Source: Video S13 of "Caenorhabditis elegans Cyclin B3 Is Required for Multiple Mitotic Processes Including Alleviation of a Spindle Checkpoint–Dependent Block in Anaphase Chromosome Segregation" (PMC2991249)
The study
The authors deplete chosen proteins by feeding hermaphrodite worms bacteria that make double-stranded RNA (RNAi), cut out the embryos about 24 h later, and film the first embryonic cell division live on a spinning disk confocal microscope.

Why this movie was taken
It is a comparison condition. A one-cell embryo comes from a worm treated with smc-4(RNAi). SMC-4 is a subunit of condensin, a complex known from earlier work to act in mitotic chromosome condensation. The strain is OD57: mCherry::histone H2B (red/orange) marks chromosomes, and GFP::alpha-tubulin (green) marks microtubules, including the spindle. There is one panel with both colours overlaid. The methods give one image every 30 s, with optical sections 1 µm apart; playback is 2.5 frames per second. No clock or scale bar is visible in the frames checked, and the embryo's orientation is not stated.

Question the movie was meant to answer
When SMC-4 is depleted, how do the chromosomes and spindle look and behave during the first mitosis, and how long does each stage take?

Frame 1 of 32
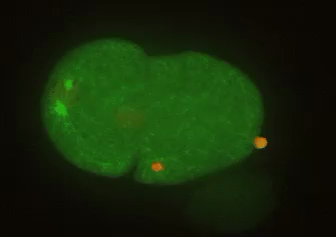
The system is a one-cell C. elegans embryo heading into its first mitosis. After fertilization the egg holds two pronuclei. The sperm brings the centrosomes, which nucleate microtubule asters and normally capture the oocyte pronucleus, draw it over to the sperm pronucleus, and then build the spindle. Meanwhile chromosomes condense, and condensin, which needs SMC-4, normally shapes them into compact, stiff rods whose sister chromatids can separate cleanly. Depleting SMC-4 tests how chromosomes and spindle cope without that organization, and whether the timing of mitosis changes.

The embryo is now in prophase, before the pronuclei meet. Tubulin marks two separated asters close to the cortex at one end, flanking a faint nuclear region that is probably the sperm pronucleus, so that end should be posterior. The oocyte pronucleus, a dim histone haze, already lies in the posterior half, apparently on its way to the asters. Deep indentations near mid-embryo fit the pseudocleavage furrow, a transient cortical contraction of this stage. The two compact histone bodies, one at the opposite end and one beside the furrow, are probably polar bodies. Neither pronucleus shows distinct chromosomes. Stage alone probably does not explain this, because in the paper's control embryo the oocyte pronucleus already holds clumped chromosomes before the pronuclei meet. The pronucleus is dim here, perhaps partly out of focus, so one frame cannot yet credit the difference to SMC-4 loss.

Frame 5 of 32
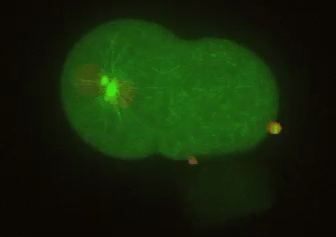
The sperm asters have gathered in the oocyte pronucleus and are starting to carry both pronuclei toward the cell centre. The oocyte pronucleus crossed most of the remaining gap between frames 2 and 3, about 30 s, probably hauled by dynein along aster microtubules. The two histone-marked nuclei now flank the asters, the sperm pronucleus on the posterior side, and the asters have moved well away from the posterior cortex. Their microtubules are longer and denser, consistent with centrosomes maturing toward mitosis.

The asters appear closer together, but this is probably their axis tilting in depth. The polar body near the furrow shifted to the embryo's outline, suggesting the embryo is rolling slightly. The pseudocleavage furrow is relaxing.

Capture therefore proceeds after smc-4(RNAi). Histone remains mostly diffuse, with slight mottling in the oocyte pronucleus and no distinct rods. That fits delayed condensation, since wild-type chromosomes are typically condensing around pronuclear meeting, but dim signal and focus leave it unproven.

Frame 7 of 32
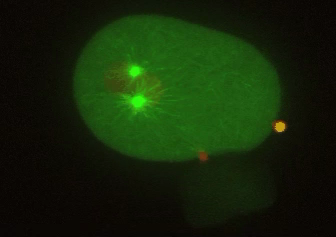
The joined pronuclei and their centrosomes are moving toward the cell centre as one unit, and the centrosomes now sit on opposite sides of the junction between the pronuclei. Over about 60 s the complex moved steadily away from the posterior cortex, even allowing for the whole embryo shifting. Dynein pulling on the long aster microtubules probably drives this. The two asters, nearly overlapping before, are now well apart across the embryo's long axis, which supports the earlier idea of tilt in depth, although true separation may contribute. The spindle axis normally then rotates about 90° to lie along the long axis; that has not happened yet.

Tubulin is concentrated in larger, rounder centrosomes, consistent with continued maturation. The pseudocleavage furrow has almost gone, as cortical contractility subsides.

Both pronuclei remain distinct, so their envelopes are probably intact. Histone is still hazy, with faint texture but no resolvable chromosomes. This adds to the suspicion of poor condensation after SMC-4 depletion, but the signal is weak.

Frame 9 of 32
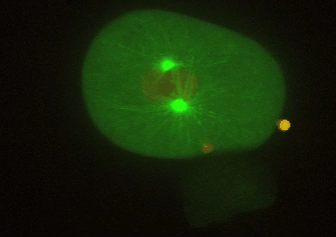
The pronuclei and centrosomes are still centring as one unit, and have nearly reached mid-embryo. Measured from the posterior cortex, the complex advanced from about 30% to 45% of embryo length in 60 s, slightly faster in the second half. Long astral microtubules now reach far into the cytoplasm, where dynein probably pulls on them. Rotation may be starting: the anterior-leaning centrosome has moved ahead, tilting the axis by roughly 10°, though the axis is still mostly transverse. Centrosome spacing grew mainly in the first 30 s and then held, as expected once the centrosomes sit on opposite sides of the joined nuclei.

Microtubules cross the oocyte pronucleus, probably over its surface, because a tubulin-poor nuclear area persists beside them and suggests intact envelopes. Histone remains diffuse. Wild-type chromosomes are usually distinct threads or rods by centration, so their absence here strengthens the case for defective condensation after SMC-4 depletion, although the dim signal still limits certainty. Centration itself does not appear to be blocked.

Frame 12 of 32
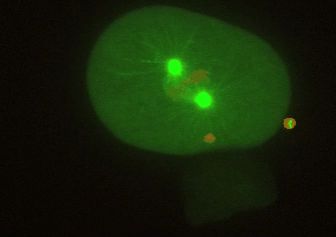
The embryo has probably passed nuclear envelope breakdown and is starting to build its spindle. Through frame 10 the nuclear space held no more tubulin than the cytoplasm. By frame 11, 30 s later, it held about 15% more, and now forms a haze roughly a fifth brighter than the cytoplasm between the centrosomes. Cytoplasmic tubulin has probably flooded in through permeable envelopes, giving the larger, brighter centrosomes access to chromosomes.

The complex has reached mid-embryo, and the rotation suspected earlier is real. The centrosome axis turned about 25° in 90 s at nearly constant spacing, so it is only a little over halfway to the long axis as the spindle begins to form. The paper's control embryo is about as oblique at breakdown, so this need not be a defect.

Chromatin is finally compacting, the oocyte set first: the oocyte pronucleus turned mottled at frame 10, while the sperm pronucleus stayed smooth. Histone has now gathered into two irregular masses, oocyte chromatin anterior and sperm chromatin posterior and still fainter, lying across the space between the poles without resolvable rods. Loss of unbound histone from the nuclei may sharpen the contrast, but the masses also grew brighter, which suggests real compaction. In worm embryos depleted of the condensin II subunit HCP-6, condensation likewise becomes visible only about 90 s before breakdown, instead of about 240 s [PMC8714079].

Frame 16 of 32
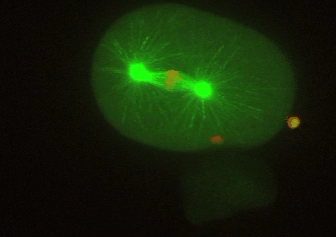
The embryo has built a bipolar spindle and, over 2 min, gathered both parental chromosome sets at its equator, going from prometaphase to a metaphase-like state. Through frame 13 the two chromatin masses were still distinct. They merged by frame 14, then narrowed into a transverse band as tubulin bundles thickened between poles and chromosomes, probably reflecting kinetochore attachment and chromosome pushing and pulling. The band is thick and lumpy, unlike the thin, sharp plate of the paper's control embryo, so congression works despite imperfect packing. Chromosomes have not visibly separated.

Rotation is essentially complete, with the spindle now near the long axis. The anterior pole barely moved while the posterior pole advanced toward the posterior cortex, so pole spacing grew from about a fifth to a third of embryo length and the spindle sits posterior of centre. That displacement is normal and usually reflects stronger cortical pulling on the posterior aster. In the control, spacing stayed near 22–23% of embryo length until the plate formed; here the poles spread earlier. Soft, condensin-poor chromatin may resist the pulling weakly, but that is a guess, and levelling in depth may add to the apparent growth.

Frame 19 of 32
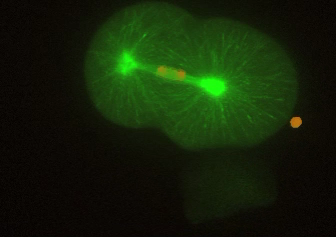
The embryo has entered anaphase and begun cytokinesis. The chromatin is still one band at frame 17, two sets by frame 18 and further apart now, so anaphase starts 3–4 min after envelope breakdown, with no obvious long arrest; the paper's control embryo takes 2.5–3.5 min. Pole spacing grew faster each interval while chromosome-to-pole distance hardly changed. Pole separation (anaphase B) therefore carries the sets apart, probably driven by cortical dynein pulling on astral microtubules.

Histone still joins the two sets along the tubulin-rich midzone. Tubulin overlap cannot easily explain it, because microtubules of similar brightness in the asters carry almost no histone signal, and the control's midzone shows none between its sets. This fits chromatin bridges from sisters left poorly resolved without SMC-4. The sets are also less separated than the control's at the matching time, about 9% of embryo length against 12%.

A furrow now indents both sides near the midzone, probably positioned by RhoA signalling from spindle and asters. It is cutting off a smaller cell opposite the terminal polar body, where the centrosome has spread and flattened as posterior centrosomes typically do, confirming which end is posterior.

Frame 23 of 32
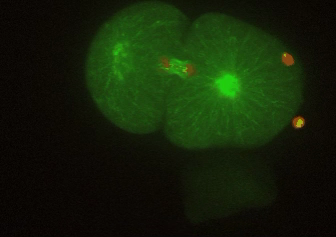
The embryo is leaving mitosis while it closes the furrow around the spindle midzone, but its chromatin is lagging. Over 2 min the poles kept separating, by roughly a quarter, while the histone sets gained only about 2–3% of embryo length, so the pole-to-chromatin gap now widens instead of holding, mostly on the posterior side. The microtubules linking poles to chromatin thinned and were largely gone by frame 22, which would weaken the pull on the chromosomes. They thin in the paper's control embryo too, yet there the sets stay close to their poles and move apart to about 18–19% of embryo length, against 11% here, while the poles separate to a similar extent. Unresolved sister DNA is therefore the likelier brake. A weak histone signal still crosses between the sets, above what the midzone tubulin adds, consistent with chromatin bridges; the sharpest streaks may be exaggerated by the display.

The furrow deepened first on one side, then on both. Midzone tubulin now forms sharp bundles, probably antiparallel microtubules being compacted by the furrow.

The posterior centrosome flattened and broke up while the anterior one stayed round, the normal asymmetry at this stage; microtubule pulling probably rips the material apart as it is dephosphorylated [PMC13643532]. A second polar body at the anterior end supports this polarity.

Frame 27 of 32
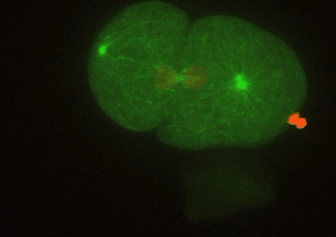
The two daughter cells are rebuilding nuclei and finishing cytokinesis, yet their chromatin remains stuck at the division plane. Over 2 min each histone set swelled from a small ragged patch into a smooth, roughly round, diffuse body, with most of the change by frame 25, as expected when envelopes reform, import resumes and chromatin decondenses. Midzone tubulin narrowed into a thin waist, probably a forming midbody, though full closure is not shown.

Both nuclei taper toward that waist like a bow tie, with histone still detectable across it, and their centres are only about 13% of embryo length apart. In the paper's control embryo the nuclei round up and move away from the division plane, reaching about a third of embryo length apart 5 min after anaphase onset. Here the gap to the centrosome has instead grown to about 30% of embryo length in the posterior cell and 20% in the anterior cell. A DNA tether from unresolved sisters after SMC-4 loss is the likeliest cause.

The centrosomes shed most of their tubulin-rich material. The anterior one shrank to a two-lobed focus, perhaps separating centrioles, and the posterior one to a dot near the cortex. One polar body slid steadily to the other, probably carried by cortical flow.

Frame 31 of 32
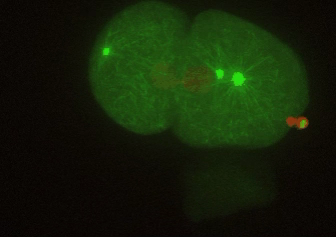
The anterior cell is starting its next centrosome cycle while its DNA still seems tied to its sister's. The two-lobed focus has become two centrosomes, each organizing astral microtubules. Their spacing more than doubled over 2 min, supporting the earlier suggestion of separating centrioles. Between frames 29 and 30 the whole pair shifted toward the nucleus, bringing the smaller centrosome to the nuclear edge; it then stayed there while the larger one moved slightly away. Normally dynein at the nuclear envelope helps hold nucleus and centrosome together; here the tethered nucleus probably acted as the anchor, so the centrosomes came to it.

Nuclear spacing rose modestly for about 60 s and then stalled near 15% of embryo length. The midzone microtubules thinned and disappeared by frame 31, yet a faint histone strand still joins the nuclei. Tubulin overlap cannot explain it, strengthening the case for a chromatin bridge.

The posterior centrosome remains a single focus near the cortex, far from its nucleus, fitting that cell's normally slower cycle. Whether cytokinesis sealed around the bridge is unclear.

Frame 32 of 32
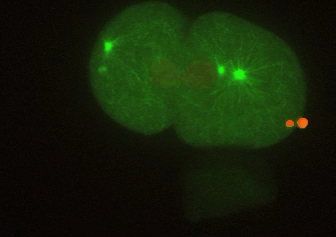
The posterior cell has probably also begun its next centrosome cycle. A second, dimmer tubulin focus now lies near its cortex beside the brighter one, which has gained clearer astral microtubules. Its appearance well apart within 30 s suggests that it partly came into focus, so frame 31's single focus may have missed an already separated partner. Both foci remain far from the nucleus, where centrosomes would normally sit.

In the anterior cell, centrosome spacing held steady, with one still at the nuclear edge. The nuclei also kept their spacing, pressed near the division plane. They look rounder and the histone strand is fainter, but some histone signal still fills the narrow gap between them where tubulin is almost absent. The bridge may be thinning or leaving focus, and blur from the close nuclei could contribute; the nuclei did not spring apart, so nothing shows that it broke.

Overall, after smc-4(RNAi) the embryo assembled a spindle and entered anaphase 3–4 min after envelope breakdown. The main defects were poor chromosome packing and incomplete sister separation, while the centrosome cycle continued.

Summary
The sperm centrosomes organize microtubules that collect both pronuclei, build the spindle and separate the chromosomes, while condensin normally makes sister DNA compact and separable. Times count from frame 1 at 30 s per frame. The oocyte pronucleus reached the asters by about 1 min, and the joined pronuclei were carried from the posterior to mid-embryo by about 5 min. Tubulin entered the nuclear space between 4.5 and 5 min, marking probable envelope breakdown. The centrosome axis was still turning then, and was nearly aligned by 7.5 min, when a bipolar spindle, displaced toward the posterior, held a lumpy chromatin band. Two histone sets appeared between 8 and 8.5 min, and a furrow indented by 9 min. The poles moved on while chromatin lagged, apparently joined by a bridge. By 12 min nuclei were re-forming in a bow-tie shape at the division plane. By 15–15.5 min the anterior cell, and probably the posterior one, had paired centrosomes, but both nuclei still sat beside the division plane. Complete cell separation was not shown.

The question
The movie answers it partly. After smc-4(RNAi), no distinct chromosomes were resolved in prophase (frames 1–9), whereas the paper's control embryo shows them in the oocyte pronucleus before the pronuclei meet. Mottling appeared in the oocyte pronucleus only at frame 10, and chromatin congressed as an irregular band (frames 12–16) rather than a thin plate. The spindle was bipolar and its poles separated about as far as in the control, reaching nearly half of embryo length, but the sisters separated incompletely: 2.5 min after two sets first appeared they were 11% of embryo length apart, against about 18–19% in the control. Histone signal linked them from frame 19 onward. Prophase lacks a clear start. Arrival of the oocyte pronucleus at the asters to breakdown took 3.5–4.5 min (pronuclear contact to breakdown in the control, 3–4 min). With 30-s sampling, breakdown to anaphase took 3–4 min (control 2.5–3.5 min), so no long arrest is evident. Nuclei were re-forming 3.5–4 min after anaphase onset (frame 25), against about 2.5–3 min in the control. One embryo each, weak histone signal here and no confirmation of depletion limit the answer.

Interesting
1. Nuclei and centrosomes lost their normal closeness. In the control, chromosome sets stay at about 13–15% of embryo length from their poles through anaphase and telophase; here the gaps reached about 30% in the posterior cell and 20% in the anterior cell by frame 27. One anterior centrosome later touched its nucleus, while both posterior foci remained distant. A compact posterior focus also drifts off the nucleus in the control, but less far. A DNA tether probably anchors the nuclei. The separation is clear; the cause is moderately certain. Cutting the bridge with a laser should free the nuclei to move toward their centrosomes.

2. The furrow did not visibly regress over about 6.5 min despite chromatin at its plane (frames 19–32). The cell may complete division around the bridge, cut it, or delay final sealing. In other work, bridges caused by depleting the condensin I subunit CAPG-1 were eventually resolved in embryos with the midbody nuclease LEM-3, but persisted without it [PMC5820297]. Persistence of the furrow is clear, the outcome unknown. A membrane marker, longer filming and LEM-3 loss would test this.

3. The spindle poles spread earlier than in the control. About 1.5 min after breakdown they were 28% of embryo length apart, against 23%, and they reached a third before anaphase. Chromatin without condensin may be too soft to resist cortical pulling, or a spindle levelling out of depth may only appear to lengthen. I am fairly sure of the projected spacing, less of the cause. Three-dimensional pole tracking in matched embryos, with cortical pulling reduced by gpr-1/2(RNAi), would tell. Late rotation, by contrast, is not a sign of SMC-4 loss: the control axis is also about 35° off at breakdown.

